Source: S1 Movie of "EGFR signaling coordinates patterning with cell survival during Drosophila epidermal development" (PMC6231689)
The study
The authors use Drosophila embryos lacking segmentation genes to ask how apoptosis is triggered in mispatterned epidermal cells. One such gene is the pair-rule gene fushi-tarazu (ftz).

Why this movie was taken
To follow transcription of the proapoptotic gene head involution defective (hid) live in one ftz mutant embryo (ftzΔ.attP, a null allele). The reporter, hidΔ.GFP, has a GFP cDNA inserted at the hid locus in place of the first coding exon, so it reports hid transcription and is also a hid null allele; the paper says it was used homozygous throughout. Single greyscale panel: brighter means more GFP fluorescence. The dechorionated embryo was in a hanging drop of oil and imaged on a confocal microscope every 10 min. The clock at lower right gives hours after egg laying (hours:minutes), from 01:40 to 15:30. No scale bar is shown, and the embryo's orientation is not stated.

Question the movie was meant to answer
Is the hid reporter active in a ftz mutant embryo, and if so, when and where?

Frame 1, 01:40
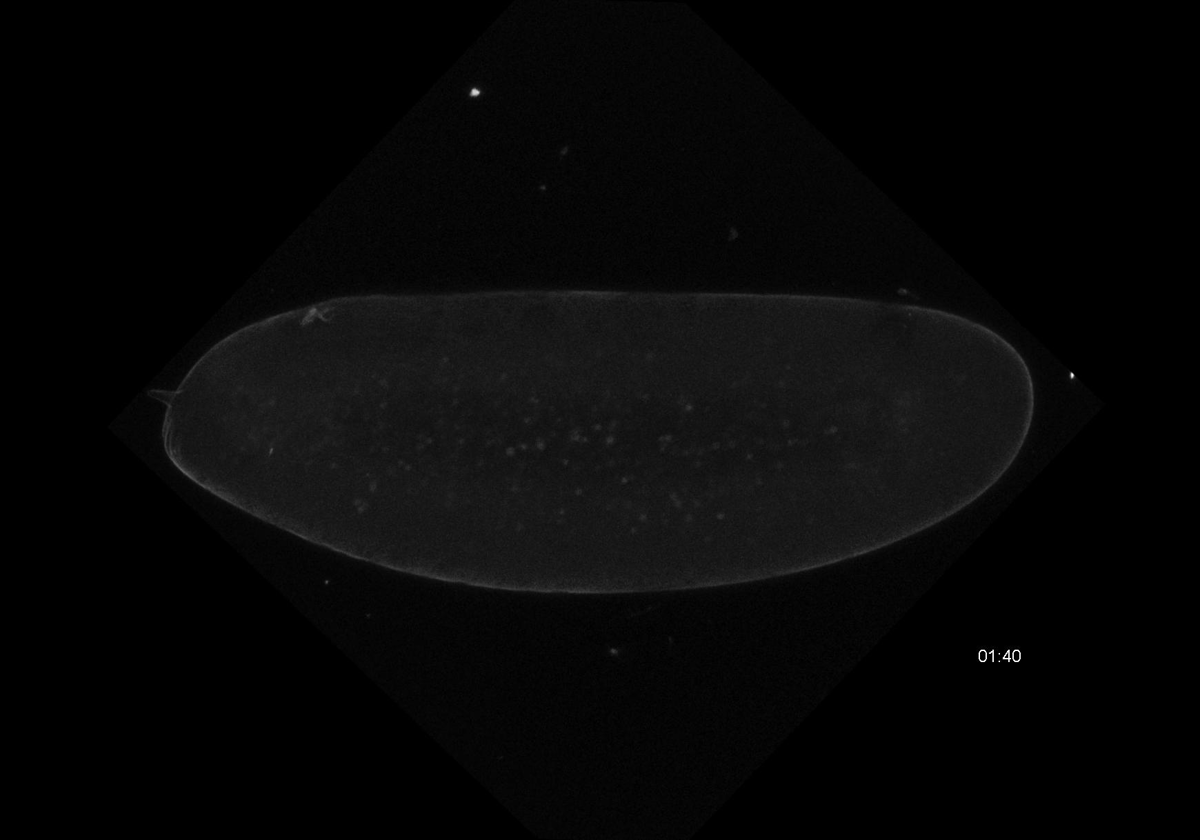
The system is a Drosophila embryo whose segment-patterning network lacks one part. Normally, maternal gradients and gap genes set up pair-rule stripes. Ftz, made in seven of these, helps switch on engrailed in the even-numbered parasegments. Without Ftz those engrailed stripes fail, leaving about half the usual number of segment units and epidermal cells with faulty positional identity. In other work, many such cells die by apoptosis. Hid drives death by blocking Diap1, the inhibitor that restrains caspases. Here the hid locus makes GFP instead of Hid, so cells that activate hid should glow, and because they lack Hid many may survive long enough to be seen. GFP must be made and fold, so light will lag behind transcription and outlast it.

At 01:40 the embryo should be a syncytial blastoderm, its nuclei dividing in shared cytoplasm and most zygotic genes still silent. It shows no patterned reporter signal: even brightened, there is only a dim, diffuse haze, a vitelline membrane rim and scattered central specks, probably autofluorescent yolk. No cell outlines or folds are resolved. The pointed projection at one end looks like the micropyle, which would mark the anterior. This is the baseline against which hid activation can be judged.

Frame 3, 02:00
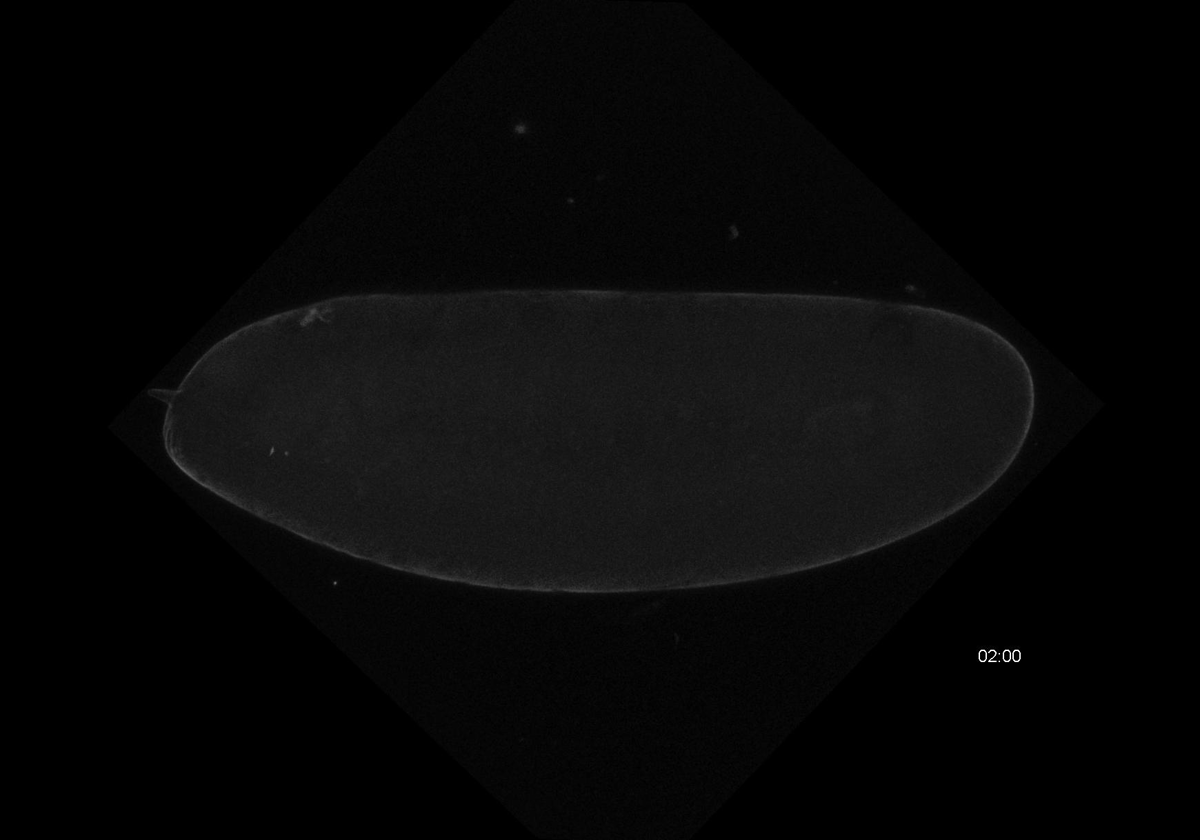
The embryo still shows no patterned hid reporter signal, as expected before the loss of Ftz can have much effect. In other work, the seven Ftz stripes resolve only in nuclear cycle 14, roughly 2 to 3 hours after laying. At 02:00 this embryo is probably still in its last syncytial divisions, or just entering that cycle, so its nuclei have little faulty pattern to respond to yet.

The interior did change. Most of the scattered specks dim by 01:50 and are almost gone by 02:00, and the darker band they occupied fills in to an even haze. If the specks are yolk, this could be yolk withdrawing inward as clear cytoplasm collects at the cortex around the nuclei. The specks fade nearly in place, though, rather than streaming away, so bleaching or a slight focus shift could also explain it. The evened haze has no stripes, so it is better read as background than as hid transcription.

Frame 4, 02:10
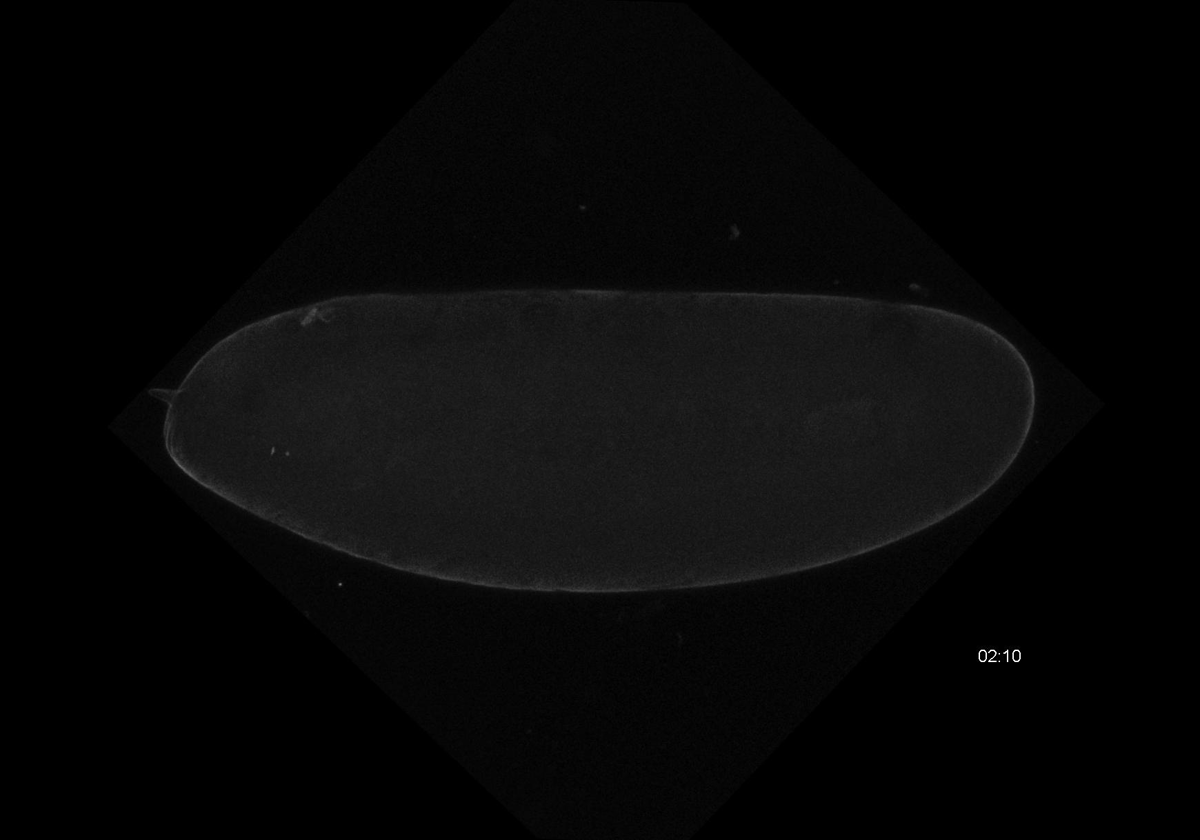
The embryo did not visibly change between 02:00 and 02:10, and the hid reporter still gives no patterned signal: the haze inside stays even, with no stripes or brighter cells. By its age the embryo is probably in, or entering, nuclear cycle 14, when membrane begins to grow down between the cortical nuclei and pair-rule stripes sharpen in wild type. Neither would show here, because nothing labels membranes or pair-rule products. Even if a few nuclei had begun transcribing hid, GFP would still need time to be made and fold, so the dark frame rules out earlier strong expression better than it rules out transcription starting now.

The interior specks that faded by 02:00 have not returned. That makes a brief focus wobble less likely, but does not separate yolk withdrawal from bleaching or a lasting focus shift.

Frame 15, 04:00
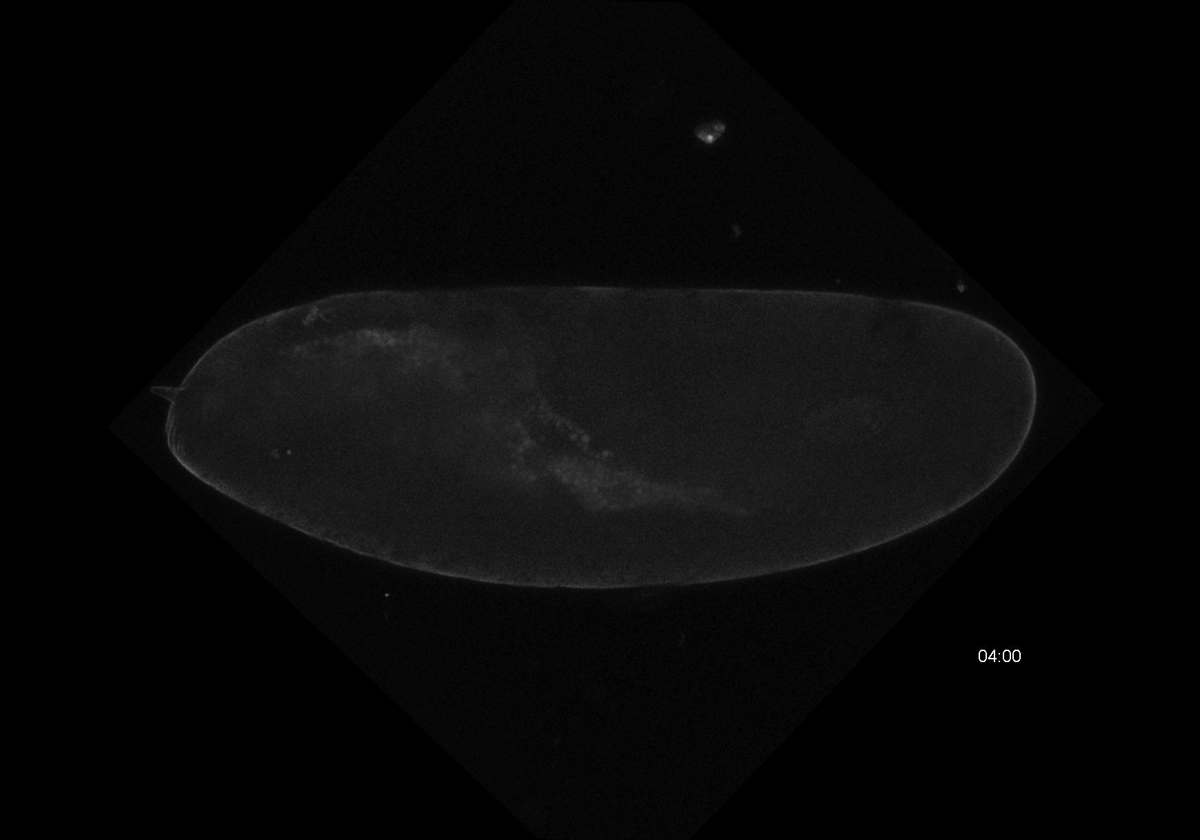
The embryo has probably begun gastrulating, and its moving cell sheets are bringing yolk back into view. The interior stays even until 02:50. By 03:00 granular patches appear toward the anterior and near the posterior pole, and by 03:20 a dark transverse cleft lies a little over a third of the way from the presumed anterior end, where the cephalic furrow forms in wild type. Behind it, a dark rounded front borders the granules and shifts forward by 04:00. This could be the germ band extending over the dorsal side, squeezing the visible yolk into a narrow oblique strip.

The granules are unlikely to report hid. They appear abruptly within 10 minutes; the posterior patch then moves forward and is gone by 03:30, while the central mass brightens to about 03:30 and thins as it is squeezed, but is still present at 04:00. Cells accumulating GFP would not appear and vanish so quickly. Round, closely packed and coarse, they look more like autofluorescent yolk globules, though individual cells cannot be excluded. Their return argues against bleaching as the cause of the earlier fading. No segmental reporter pattern is evident yet.

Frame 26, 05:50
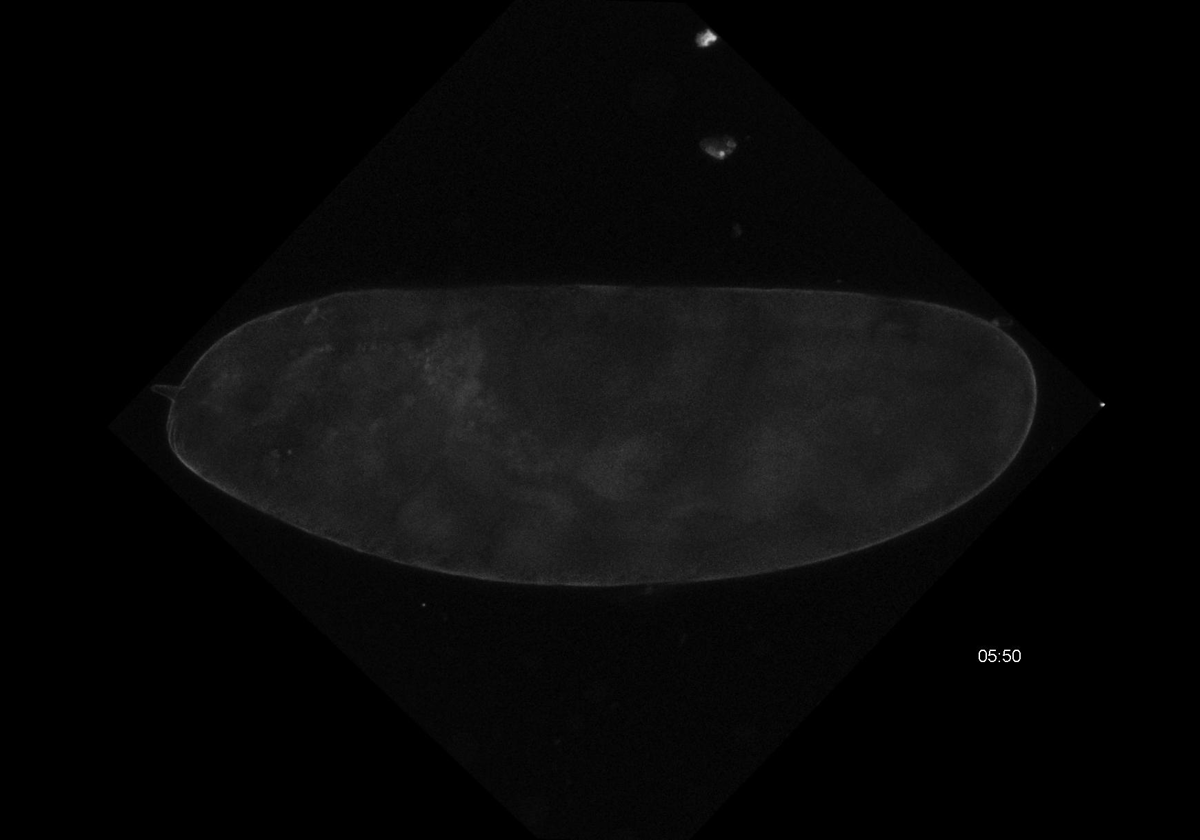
The embryo is probably holding its germ band near full extension, and its cells may now be showing the first hid reporter signal. The yolk strip loses its rear tail by 04:40, and the dark front behind it shifts little after about 05:00. This slowing fits germ-band extension finishing, and supports the earlier reading of that front.

From about 05:10, and clearly by 05:50, broad, soft patches brighten through the trunk, separated by darker gaps, with smaller ones in the head. Unlike the yolk granules, they are smooth and build up over successive frames, as accumulating GFP would. Their spacing could reflect the mispatterned segment units left without Ftz, but they are too faint and blurred to count or assign to epidermis. Since GFP lags transcription, hid would have come on earlier, some time after Ftz stripes normally act. Deeper yolk glow or tissue folding remains possible; further brightening in the same cells would favour hid.

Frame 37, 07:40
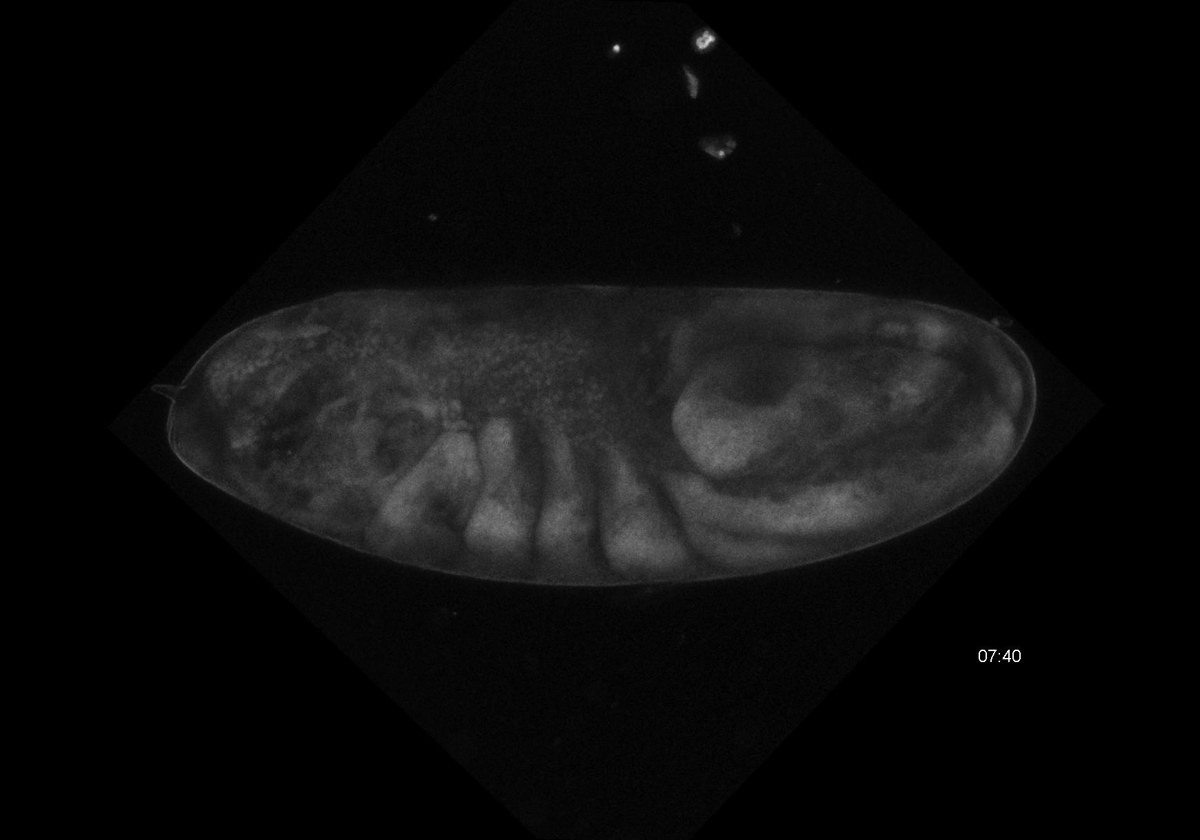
The mispatterned embryo is activating the hid reporter strongly, and its germ band has begun to retract. The faint patches seen at 05:50 persist and brighten steadily, moving with the tissue, which favours accumulating GFP over yolk glow. By 07:40 they are a bright lobe just behind the head, probably gnathal, and three broad bands along the presumed ventrolateral trunk, with a bright lengthwise strip and tail lobe farther back. Whole groups of neighbouring cells seem to express hid, rather than scattered ones. The wide spacing fits the enlarged segment units expected without Ftz. The narrow dark gaps could be cells with little hid activity or simply furrows.

The tail lobe shifts slowly toward the posterior until about 06:40, then faster, and granular yolk, probably beneath amnioserosa, spreads into view ahead of it. This supports the earlier reading of that front as the germ band's tail end. Because these cells lack Hid, the glow reports transcription, not death; without a wild-type embryo, this movie alone cannot show how much is due to losing Ftz.

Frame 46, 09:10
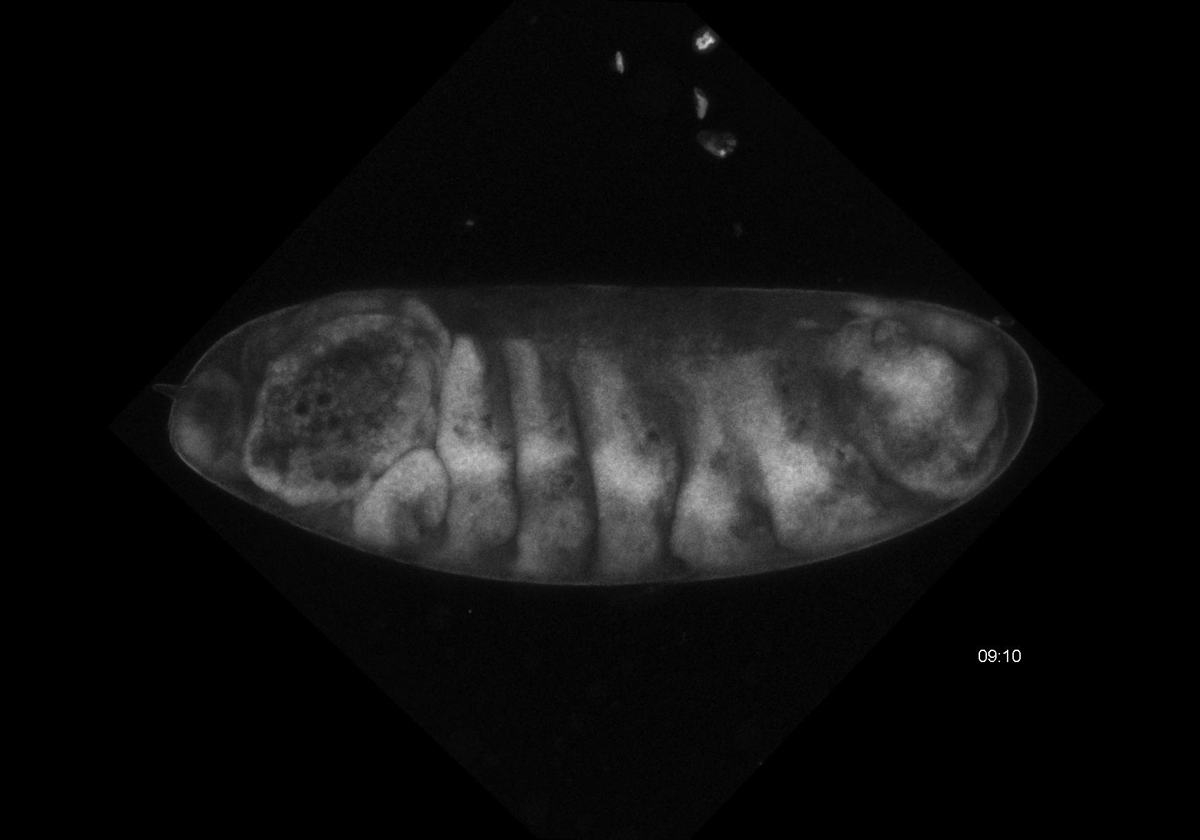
The embryo completes most of its germ-band retraction while hid reporter keeps accumulating in its mispatterned trunk. The tail lobe moves back fastest from about 08:00 to 08:40, then nearly stops at the posterior pole. In wild type, the amnioserosa helps this movement while segment cells change shape. As the tail leaves, the bright posterior strip swings from lengthwise to transverse and becomes an irregular forked band, perhaps two incompletely separated segment units.

All the trunk bands reach farther dorsally and cover the yolk, through flank cells elongating, a slight roll of the embryo, or both. Their signal now peaks in a lateral zone, suggesting that hid activation also varies from dorsal to ventral, though tissue thickness could contribute. The dorsal region, presumably amnioserosa, stays dim.

Deep furrows coincide with many dark gaps, favouring folds over hid-negative cells there. Small dark spots within the bands may be tracheal pits; they are not evidence of death.

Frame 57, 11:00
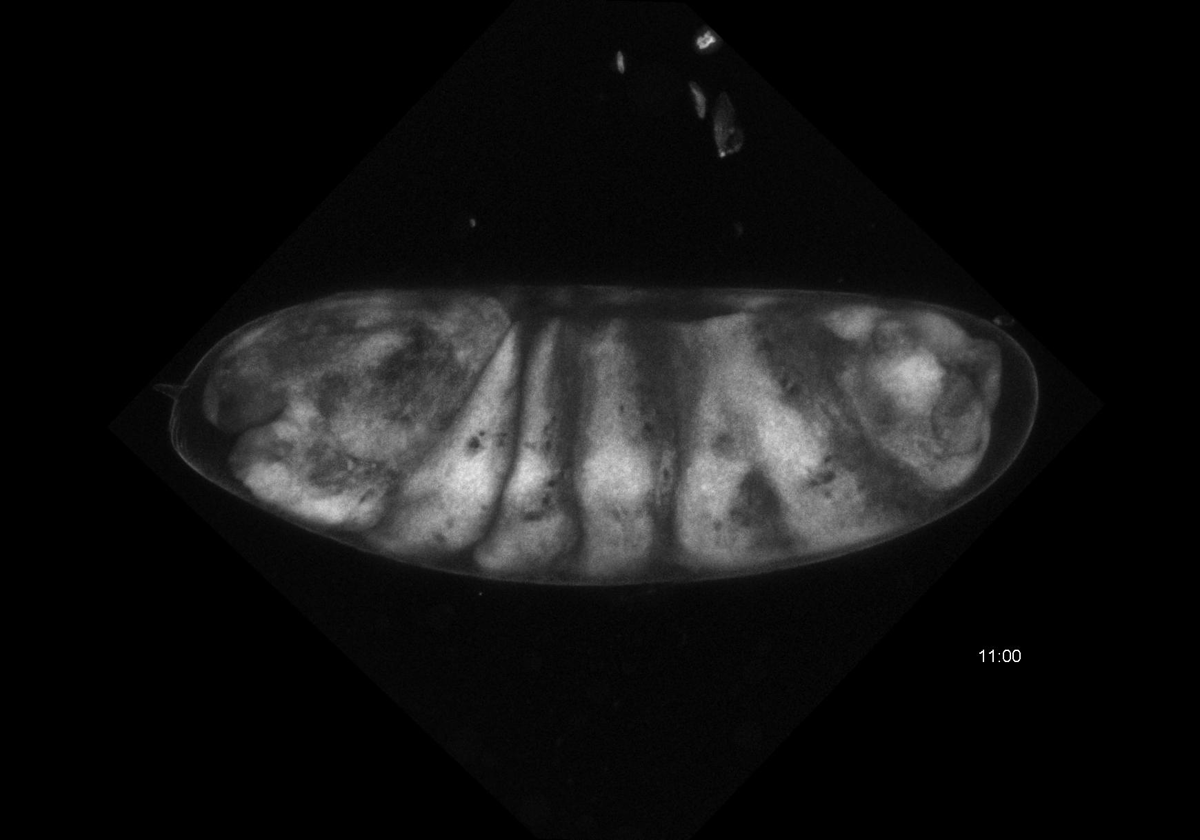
The mispatterned embryo has entered the stage of head involution and dorsal closure, and hid transcription persists or its GFP is still accumulating, though the rise is slowing. A bright ventral lobe behind the head, probably gnathal, slides forward and flattens by about 10:20. The first trunk band slants after it, and from about 10:20 the head draws back from the anterior tip. These movements resemble early head involution, which hid loss itself impairs in other work, so this homozygous embryo may not complete it.

The dim, presumed amnioserosa narrows to a dark dorsal slit. From about 10:20 a reporter-positive edge, probably the opposite flank, shows beyond its rear end; the slit tapers to a point above the fork, and that point moves forward by 11:00. This looks like dorsal closure zipping from the posterior corner. Faint patches also appear beyond the slit above the second and third bands by 11:00. Ventral and lateral parts of the bands brighten together, so the lateral peak persists. The fork stays joined dorsally, supporting incompletely separated segments.

Some gaps behind the second and third bands widen to show dim tissue, so hid-low cells there now seem more plausible than folds alone. The dark spots have multiplied and deepened when tracheal pits should normally have closed, which weakens that earlier reading; they may be hid-low sensory cells or oenocytes.

